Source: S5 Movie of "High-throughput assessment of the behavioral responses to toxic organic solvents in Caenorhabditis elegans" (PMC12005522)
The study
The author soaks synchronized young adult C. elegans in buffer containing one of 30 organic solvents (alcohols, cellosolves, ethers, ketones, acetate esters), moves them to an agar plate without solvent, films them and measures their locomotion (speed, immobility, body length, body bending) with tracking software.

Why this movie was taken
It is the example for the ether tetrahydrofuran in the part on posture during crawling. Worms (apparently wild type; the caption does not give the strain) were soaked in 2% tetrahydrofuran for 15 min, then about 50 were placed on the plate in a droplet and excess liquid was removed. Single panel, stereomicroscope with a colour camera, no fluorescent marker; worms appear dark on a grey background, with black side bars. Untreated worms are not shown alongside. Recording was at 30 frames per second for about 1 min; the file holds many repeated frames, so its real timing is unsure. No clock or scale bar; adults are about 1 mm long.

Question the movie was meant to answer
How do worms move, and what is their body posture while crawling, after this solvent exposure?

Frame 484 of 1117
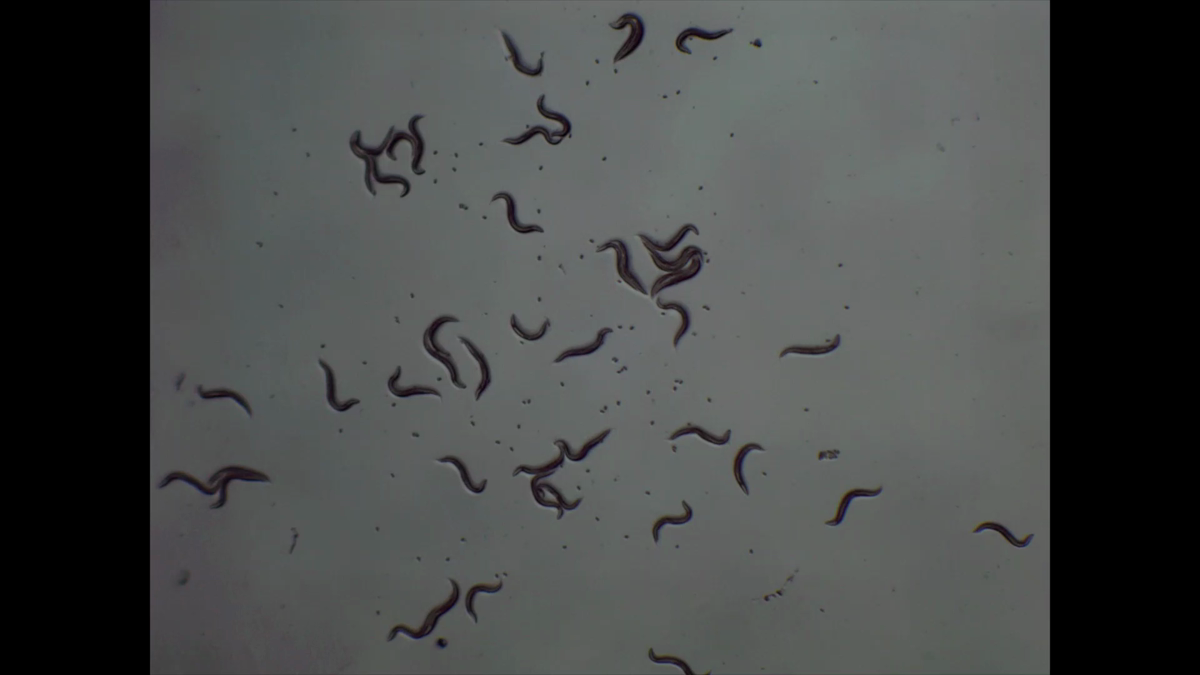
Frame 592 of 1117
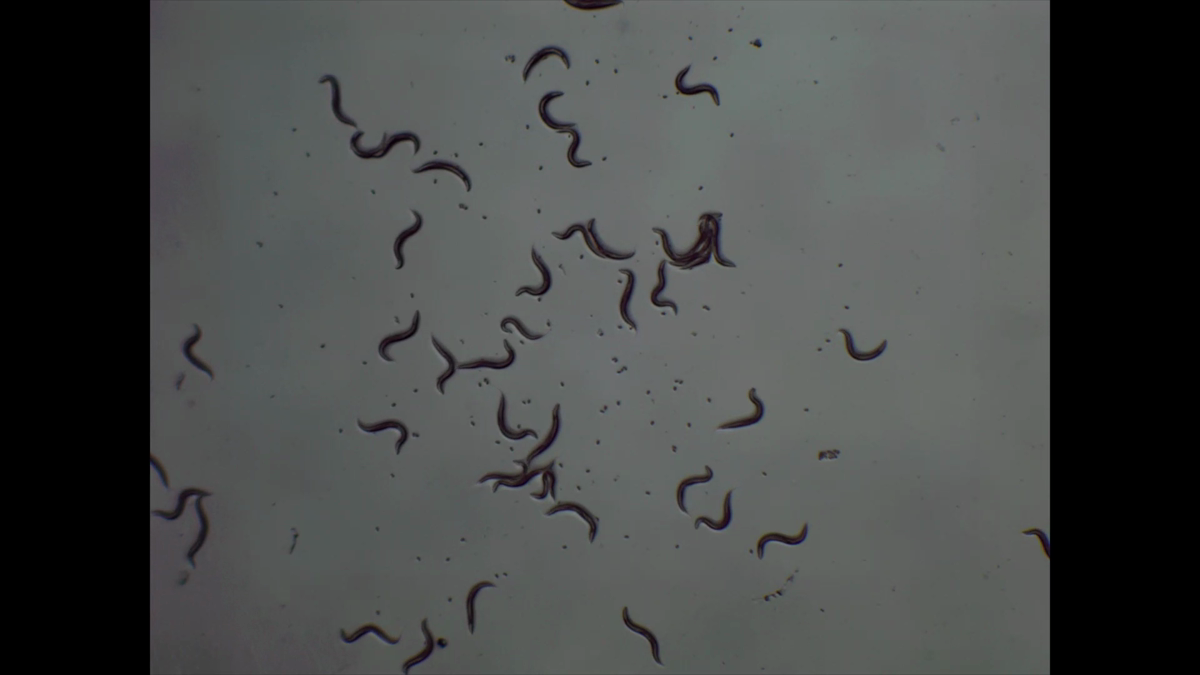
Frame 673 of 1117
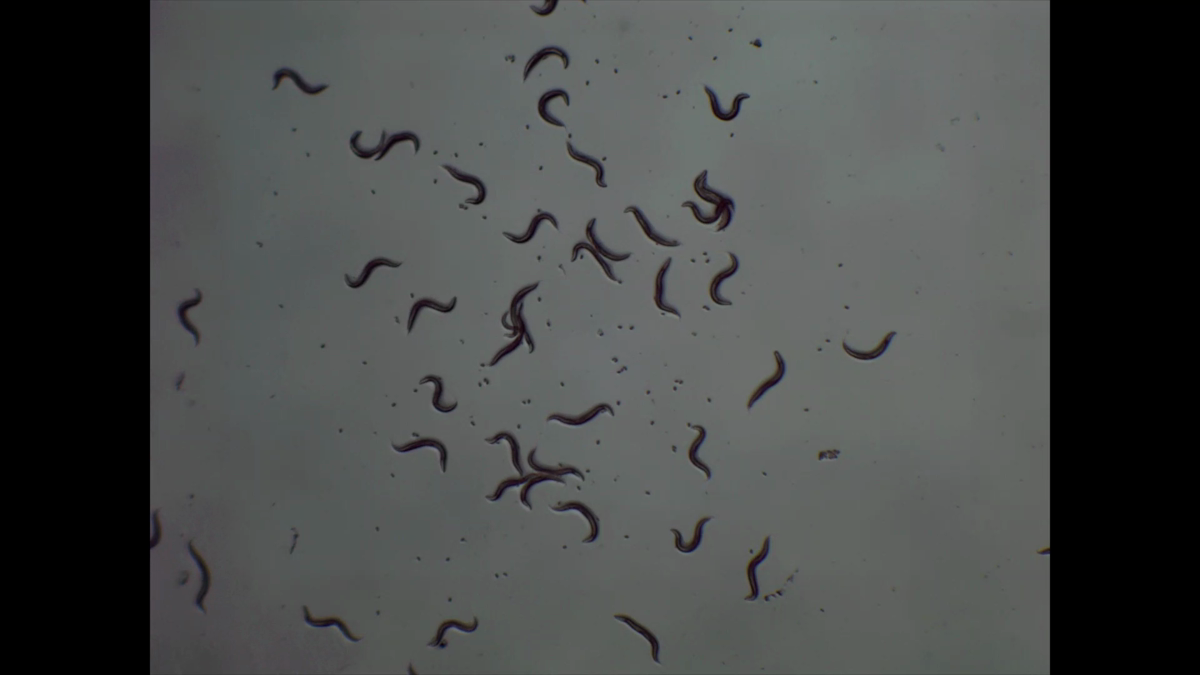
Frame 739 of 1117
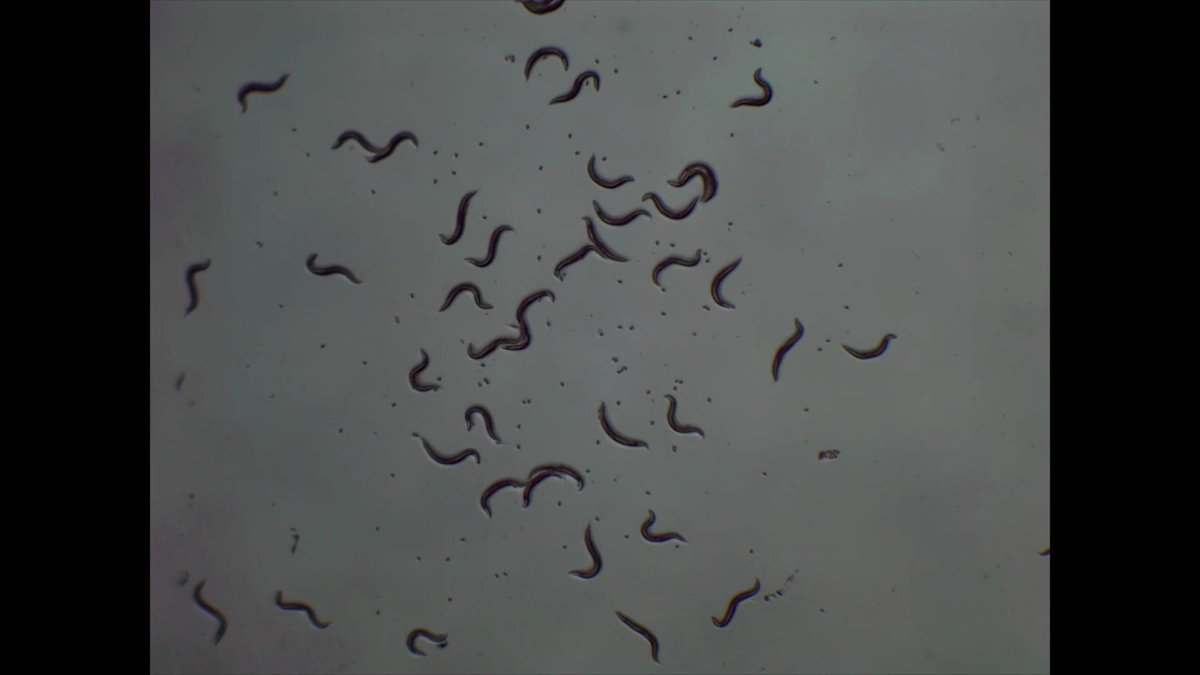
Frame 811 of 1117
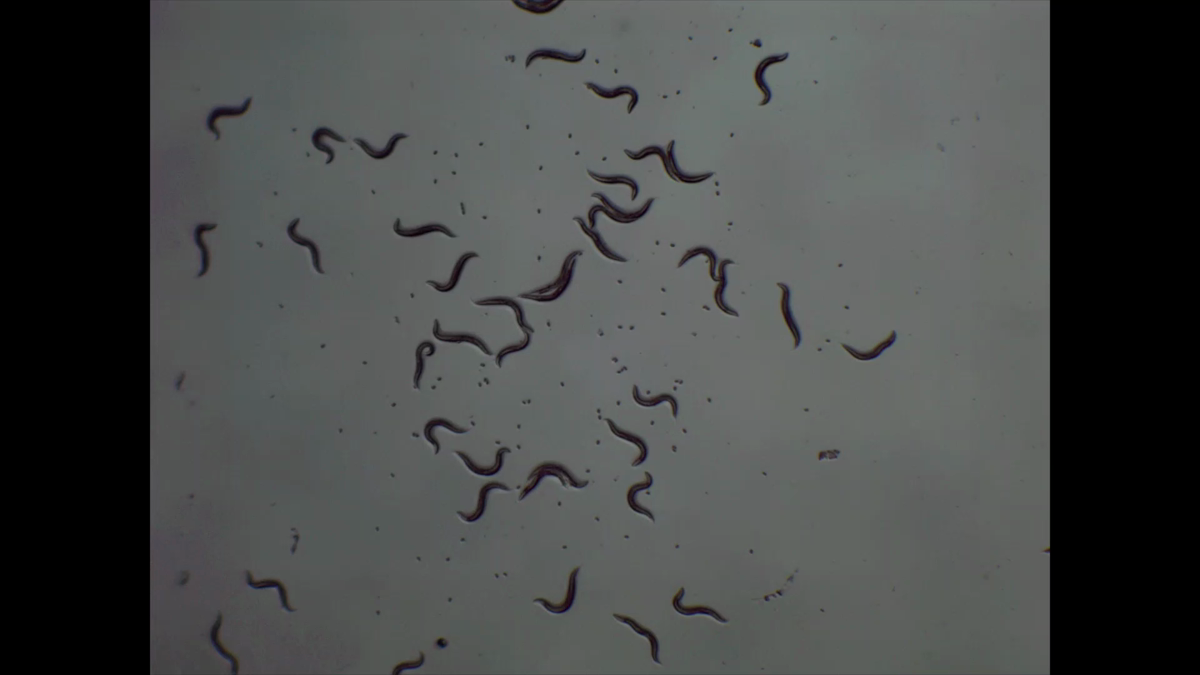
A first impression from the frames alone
Probable egg release after tetrahydrofuran exposure, continuing during filming. Seen: about 80 small ovals lie on the treated plate at its first frame, against only a few specks in the control part. More ovals appear at ten or more spots that were bare earlier (from about 700), usually uncovered as a worm draws away. The control part shows no such additions, though it is about half as long and has fewer worms. Established: food deprivation and liquid normally hold back egg laying, while excitation of vulval muscle or its motor neurons promotes it. Inference: the solvent, or its withdrawal, may release egg laying. Alternatives are older or more gravid animals, eggs carried over in the droplet (for the initial ones), more worms in view, and ordinary rebound laying after leaving liquid. The background describes locomotion only, so this is a separate output of the exposure.

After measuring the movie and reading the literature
Solvent-soaked worms lie among eggs, still laying
Worms taken out of a tetrahydrofuran bath lie among about 100 egg-like ovals, and one egg can be seen emerging during the film, but there is only one such film and no matched egg count, so it is untested whether the solvent caused the laying.

C. elegans normally holds its eggs in liquid or off food. In this movie, worms just lifted from 15 min in 2% tetrahydrofuran lie among many small ovals. Whether the solvent caused this is untested: there is one clip, and no egg count from a batch split between buffer and solvent.

The ovals are there. With worms masked, the first treated frame has 109 free spots against 24 in the control; treated spots are plump and egg-sized, control ones thin specks. Dark, rounded, fixed sites number 96 against 3, or about 2.5 against 0.14 per worm in view. Worm number does not explain it.

Some are added during filming, but fewer than the first reader thought. Of 19 sites flagged as new, about half are eggs nudged by worms, duplicates or debris; one convincing pair was present beforehand. About 6-8 remain, some beside bundles that could have hidden an egg. Emergence is directly seen once: on an exposed flank at (612,113), smooth until frame 925, a dot appears at mid-body at 927-929, stays while the worm crawls away, and becomes a free oval. The control shows no convincing addition, but at the same per-worm rate only about two were expected, so this says little.

The other movies do not repeat it at this strength. 2-butanone has 0.9 sites per worm against 0.4 in its control, with one or two additions; 3% isopropanol has 0.4 against 0.14, with none. Butanone worms shorten as much as tetrahydrofuran worms and isopropanol worms do not, so shortening does not predict egg number. I therefore drop a general contraction mechanism, though it remains possible for tetrahydrofuran.

A direct effect of tetrahydrofuran, mostly during the soak, is my leading reading at about 45%. A more gravid batch or carry-over from the growth plate is close behind: no wash is described, nearly all ovals are there at the start, and S8 Fig, after 120 min in the same solvent, shows no comparable field. Equal body width speaks only weakly against it. Osmotic rebound is unlikely, as isopropanol was the larger step.

The paper measures no eggs; it only cites that anaesthetics affect egg laying, and that reference was not opened. Forced laying in liquid is known for other drugs, nearest cocaine, and pressure controls release. Only the compound would be new. Counting eggs in tube and plate from one split batch would settle it.

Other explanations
1. Batch or carry-over (about 38%): a more gravid batch, laying at its own rate, or eggs brought from the growth plate; no egg-removing wash is described. For: nearly all ovals are there at the first frame; S8 Fig does not repeat it; the other solvents do not match it. Against: at least one egg is laid on camera (but gravid worms do that anyway); width equal to control (cannot show egg content).
2. Ordinary rebound laying after leaving liquid (about 8%): the controls presumably had the same soak in buffer and have 0.14 sites per worm; but their lack of additions is not significant, so rebound is only disfavoured.
3. Osmotic swelling on leaving the solvent (about 5%): hypo-osmotic shift promotes laying (PMC12633729). Against: 3% isopropanol (~0.39 M) is a larger step than 2% THF (~0.25 M) yet gives fewer (my arithmetic).
4. Displacement by worms: real, explains about half of the 'new' sites, not the emergence at (612,113) nor the initial excess.
5. Debris or video artefact (about 4%): ovals are uniform, sharp and fixed, but not resolved as embryos.

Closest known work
- PMC8763240 (opened), nearest: cocaine makes worms lay in liquid, 6.1 v 0.34 eggs per worm in 1 h, through acetylcholine signalling. Same: a chemical overcoming the inhibition by liquid. Differs: compound, blinded controlled counts.
- PMC12633729 (opened): osmolarity and internal pressure control egg release; no organic solvent.
- PMC12005522 (source, opened): same solvents; cites, does not measure, egg laying.
- Ref 49 of the source (PMID 8873562), not opened: anaesthetics and egg laying; direction unchecked, may anticipate this.
- PMC6629859 and PMC4158801 (abstracts only): ethanol acts on egg laying through SLO-1; inhibition, from general knowledge.
What would be left as new: only tetrahydrofuran as the stimulus. Seven searches (open PMC abstracts) returned no such report.

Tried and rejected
The pair at (600,416), first taken as mid-body laying, was present at frame 655 and pushed by a head. Four more 'new' sites match an egg lost within about 10 px. (191,496) is faint, edge-lying debris. Butanone 'new' sites (601,461) and (509,317) match lost eggs; (338,293) is a refractile scrap. Older or larger treated worms: width identical. A link between body shortening and egg number across solvents: dropped, because butanone and isopropanol have similar fold excesses despite different shortening. Control absence of laying as evidence: dropped as underpowered. Checks returned nothing and were replaced by 15 and 37.

